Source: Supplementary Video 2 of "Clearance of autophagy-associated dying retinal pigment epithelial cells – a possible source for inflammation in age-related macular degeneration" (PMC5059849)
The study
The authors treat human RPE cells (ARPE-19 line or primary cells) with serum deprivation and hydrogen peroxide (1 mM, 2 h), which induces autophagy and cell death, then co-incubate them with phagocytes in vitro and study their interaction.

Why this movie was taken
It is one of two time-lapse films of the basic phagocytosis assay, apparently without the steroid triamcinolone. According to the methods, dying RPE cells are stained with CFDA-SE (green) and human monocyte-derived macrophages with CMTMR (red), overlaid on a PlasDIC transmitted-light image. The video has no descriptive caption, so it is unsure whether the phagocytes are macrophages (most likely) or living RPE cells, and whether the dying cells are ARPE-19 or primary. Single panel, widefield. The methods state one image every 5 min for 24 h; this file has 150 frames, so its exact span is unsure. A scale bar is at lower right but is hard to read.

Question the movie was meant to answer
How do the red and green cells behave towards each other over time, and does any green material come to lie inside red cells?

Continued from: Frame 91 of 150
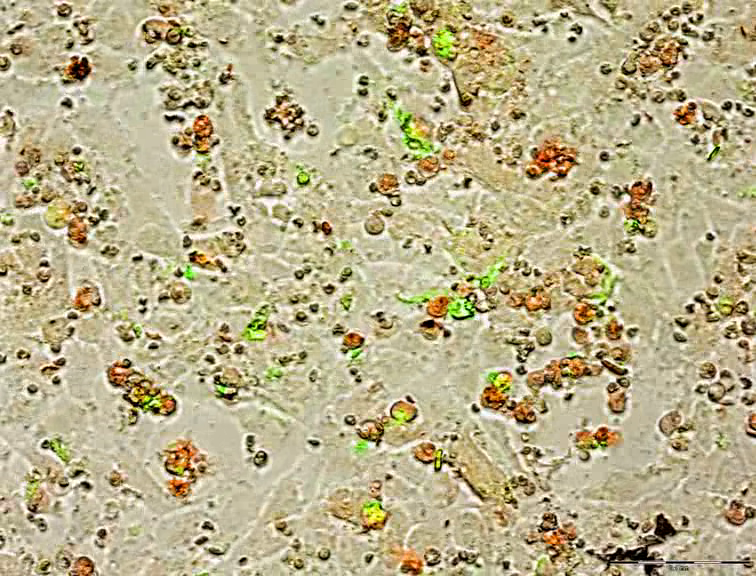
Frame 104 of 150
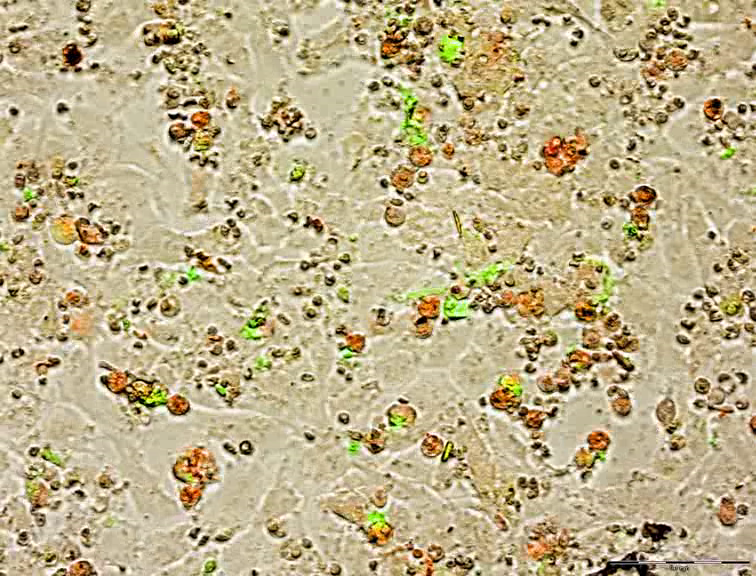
The phagocytes gain two new uptake candidates on the left, while most RPE cargo stays at their edges. In the upper-left column, one CMTMR-labelled cell beside a small CFDA-SE fragment is quickly replaced by two bodies, the lower one double-labelled. It stays so through the rest of the interval, despite varying dye balance, which fits partial uptake but also stable stacking. Farther left, a large, smooth, weakly CFDA-SE-labelled body gradually gains mixed signal as the phagocyte beside it presses closer. A phagocyte may be spreading over this corpse, although dye transfer is possible. At the left end of the phagocyte row, the older double-labelled body also persists, round and sharply outlined, with little RPE material still exposed.

The candidate below centre weakens: CFDA-SE signal now sits along one edge of the round body. In the lower cluster, the remnant separates into exposed RPE material above a CMTMR-labelled cell. The lower-right pair reorients again, with its fragment still outside.

One phagocyte at left dwindles as diffuse CMTMR signal appears in the pale swelling below it. A phagocyte flattening onto the floor is the simplest reading, since a flat, diffusely labelled patch with a bright margin also lies below the upper-left column; blebbing or dye leakage remain possible.

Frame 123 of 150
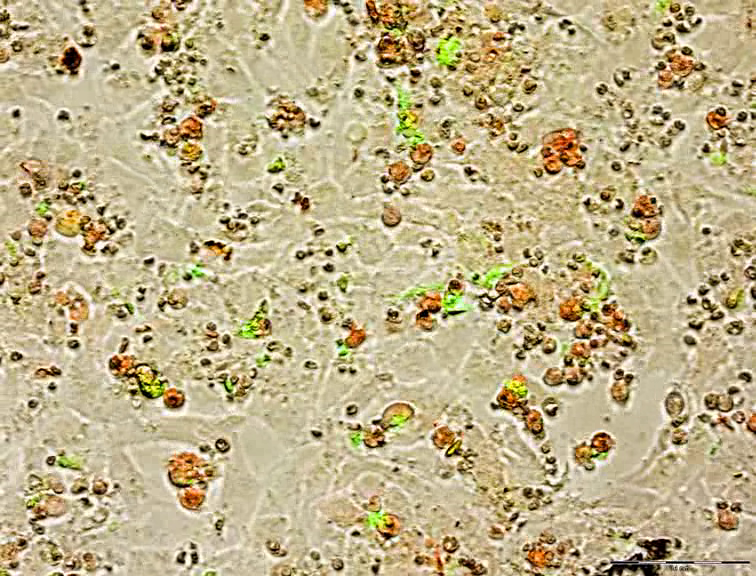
The phagocytes now hold two persistent uptake candidates. At the left end of the phagocyte row, the double-labelled body's mixed signal grows until almost no separately exposed CFDA-SE material remains, the most complete and lasting overlap so far. In the upper-left column, the double-labelled body stays together throughout the interval and its dye balance shifts toward CMTMR. Persistence favours at least partial enclosure over the brief stacking seen elsewhere, although stable attachment remains possible. Farther left, the smooth RPE body also keeps its mixed signal while the phagocyte beside it turns irregular and granular. Membrane spreading, dye transfer or phagocyte damage could explain this.

Other cargo stays exposed. Below centre, the round body swells into a smooth oval with CFDA-SE signal still confined to its lower edge, further weakening the case for enclosure. The lower-right pair compacts and then opens again with its fragment still at the surface.

Membrane changes continue: the diffuse CMTMR patch below the upper-left column shortens and largely disappears, probably as a flat phagocyte retracts, and a clear, round bleb becomes distinct left of the upper-centre strand. At far left, the pale CMTMR-labelled swelling gains a sharper rim, as a bleb or the edge of a spreading cell would.

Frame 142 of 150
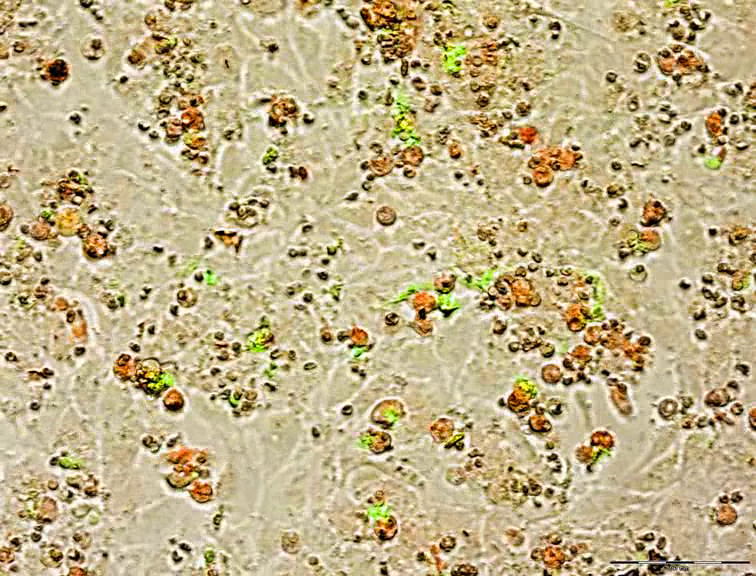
The phagocytes retain two persistent uptake candidates while other contacts keep coming apart. At the left end of the phagocyte row, the body remains double-labelled with almost no separate exposed cargo, though its mixed area shrinks. In the upper-left column, the double-labelled body also persists, with no lasting change in dye balance, and becomes less distinct from its neighbours. Stable enclosure would fit both, but so would phagocytes lying over fragments, and neither shows clear digestion. Farther left, the mixed-signal RPE body persists while its irregular neighbour rounds into a compact, sharply outlined cell, weakening my suggestion that this phagocyte was damaged.

In the lower cluster, CFDA-SE-rich material overlaps a CMTMR-labelled cell and then separates again. Below centre, the oval body rounds up and its CFDA-SE patch, previously at the lower edge, now lies within the outline; rotation explains this as well as enclosure.

The upper-right rosette loosens over several frames as one phagocyte separates, so its adhesion was reversible, and above the lower-right pair a CMTMR-labelled cell stretches into the last open gap. At far left, the CMTMR-labelled swelling becomes a narrow, curved body beside a bright-edged arc, which favours a deformable or spreading cell over a simple bleb.

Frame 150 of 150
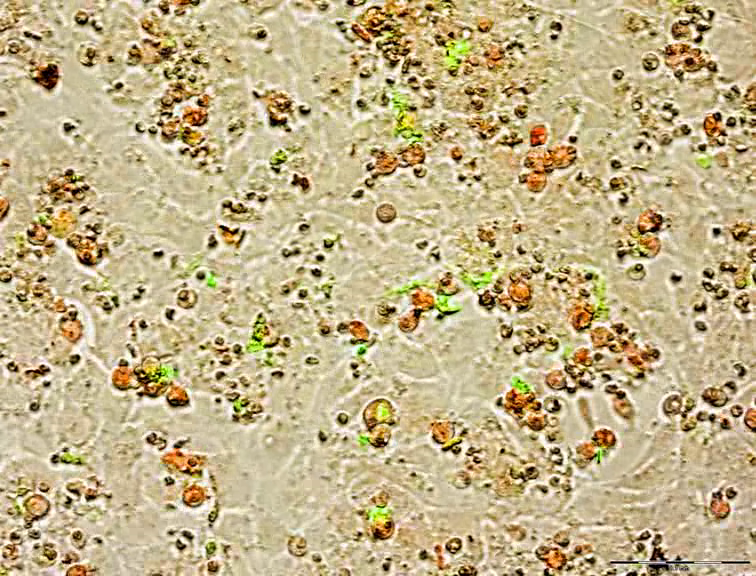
The phagocytes end the movie still gripping RPE remains, and one of their two most lasting uptake candidates comes apart. At the left end of the phagocyte row, the body that had shown both dyes for dozens of frames gives way after about frame 145 to an exposed CFDA-SE-rich fragment on top of a CMTMR-labelled cell, so even this long overlap was at least partly stacking. In the upper-left column, the double-labelled body persists, with a small CFDA-SE patch at its edge in the last frame. Below centre, the round body enlarges into a sharply rimmed oval, and its CFDA-SE patch stays well inside the outline from about frame 145. This revives the enclosure reading, although the body carries little CMTMR signal, so a swelling RPE cell holding its own dyed remnant fits as well.

The phagocytes remain mobile: the cell that left the upper-right rosette rejoins it, and the curved far-left body rounds up, supporting a deformable cell. The lower-right pair still holds its fragment at the surface.

Overall, this movie shows repeated contact, pulling and crowding around RPE remains, while flat cells have closed almost all the open floor. Some ingestion is plausible, but a widefield overlay cannot prove it.

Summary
CMTMR-labelled phagocytes, probably macrophages, search for CFDA-SE-labelled RPE remains, grip them and repeatedly reposition them, while many of the treated RPE cells recover shape and spread. At frame 1, swollen RPE clusters lie among open gaps, and several phagocytes already touch fragments. At 5 min per frame, the movie spans about 12.4 h, though this is uncertain. Within the first 9 frames a round, strongly CFDA-SE-labelled cell begins to flatten, and by frame 24 (about 1.9 h) thin RPE sheets push into open ground as phagocytes gather, pull and carry cargo. Clear, unoccupied floor roughly halves between frames 31 and 70 (2.5 to 5.8 h) and is almost gone by frame 150. Some RPE cells do die: a granular mass forms in the right-hand cluster by frame 43, and a flat labelled cell contracts into a compact, lobed body around frame 48. Phagocytes stay motile, often separating from cargo or regrouping, and bright RPE remains persist at their surfaces to the end.

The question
The movie answers partly. It clearly shows mobile CMTMR-labelled cells contacting, crowding around and shifting CFDA-SE-rich remains. Internalisation is unproven. The most complete lasting overlap, at the left end of the phagocyte row toward the lower right, shows both dyes from about frame 73 to 142, then exposes CFDA-SE-rich material again by frames 146 to 150. The best remaining candidate is the upper-left column, double-labelled from about frame 93 to 150, without clear loss of cargo signal after frame 123. Below centre, CFDA-SE signal lies inside a round outline at frame 150, but that body carries little CMTMR signal and may be an RPE cell. Against uptake, the double-labelled body in the lower cluster at frame 80 had an exposed cap by frame 91, and the lower-right pair still holds exposed cargo at frame 150. In a related assay from other work, about half of macrophages carried both dyes after 8 h, even after trypsin was used to remove bound cells (PMC6412543), so some true uptake here would be expected. Widefield overlap cannot distinguish inside from on top.

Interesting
First, a flat cell layer replaces rounded clusters. The cells arise from RPE clusters, and ground they newly cover gains weak CFDA-SE signal while open ground does not, so many are probably RPE cells that survived the injury; about half of stem-cell-derived RPE remained viable after the same treatment (PMC6412543). In Supplementary Video 1, RPE aggregates instead compact and the ground between them clears. The later signal is too faint to identify every flat cell, and they may also act as phagocytes. Track single cells with a viability dye and an RPE marker, with and without phagocytes.

Second, small, round, weakly labelled bodies cluster around phagocytes, notably at frames 57 and 150. They could be apoptotic fragments or small leukocytes; carry-over of lymphocytes is less likely if monocytes were purified by CD14 selection, as in the related assay (PMC6412543). Clustering is clear, identity uncertain. Stain for CD45, CD3 and nuclei, and film each population alone.

Third, the upper-centre strand remains exposed from frame 24 to 150 despite repeated contact. Its size, anchoring or weak "eat-me" signals may stall engulfment. Persistence is clear; the cause is a guess. Stain annexin V and extracellular DNA, test DNase, and compare with detached fragments using pHrodo and confocal stacks.

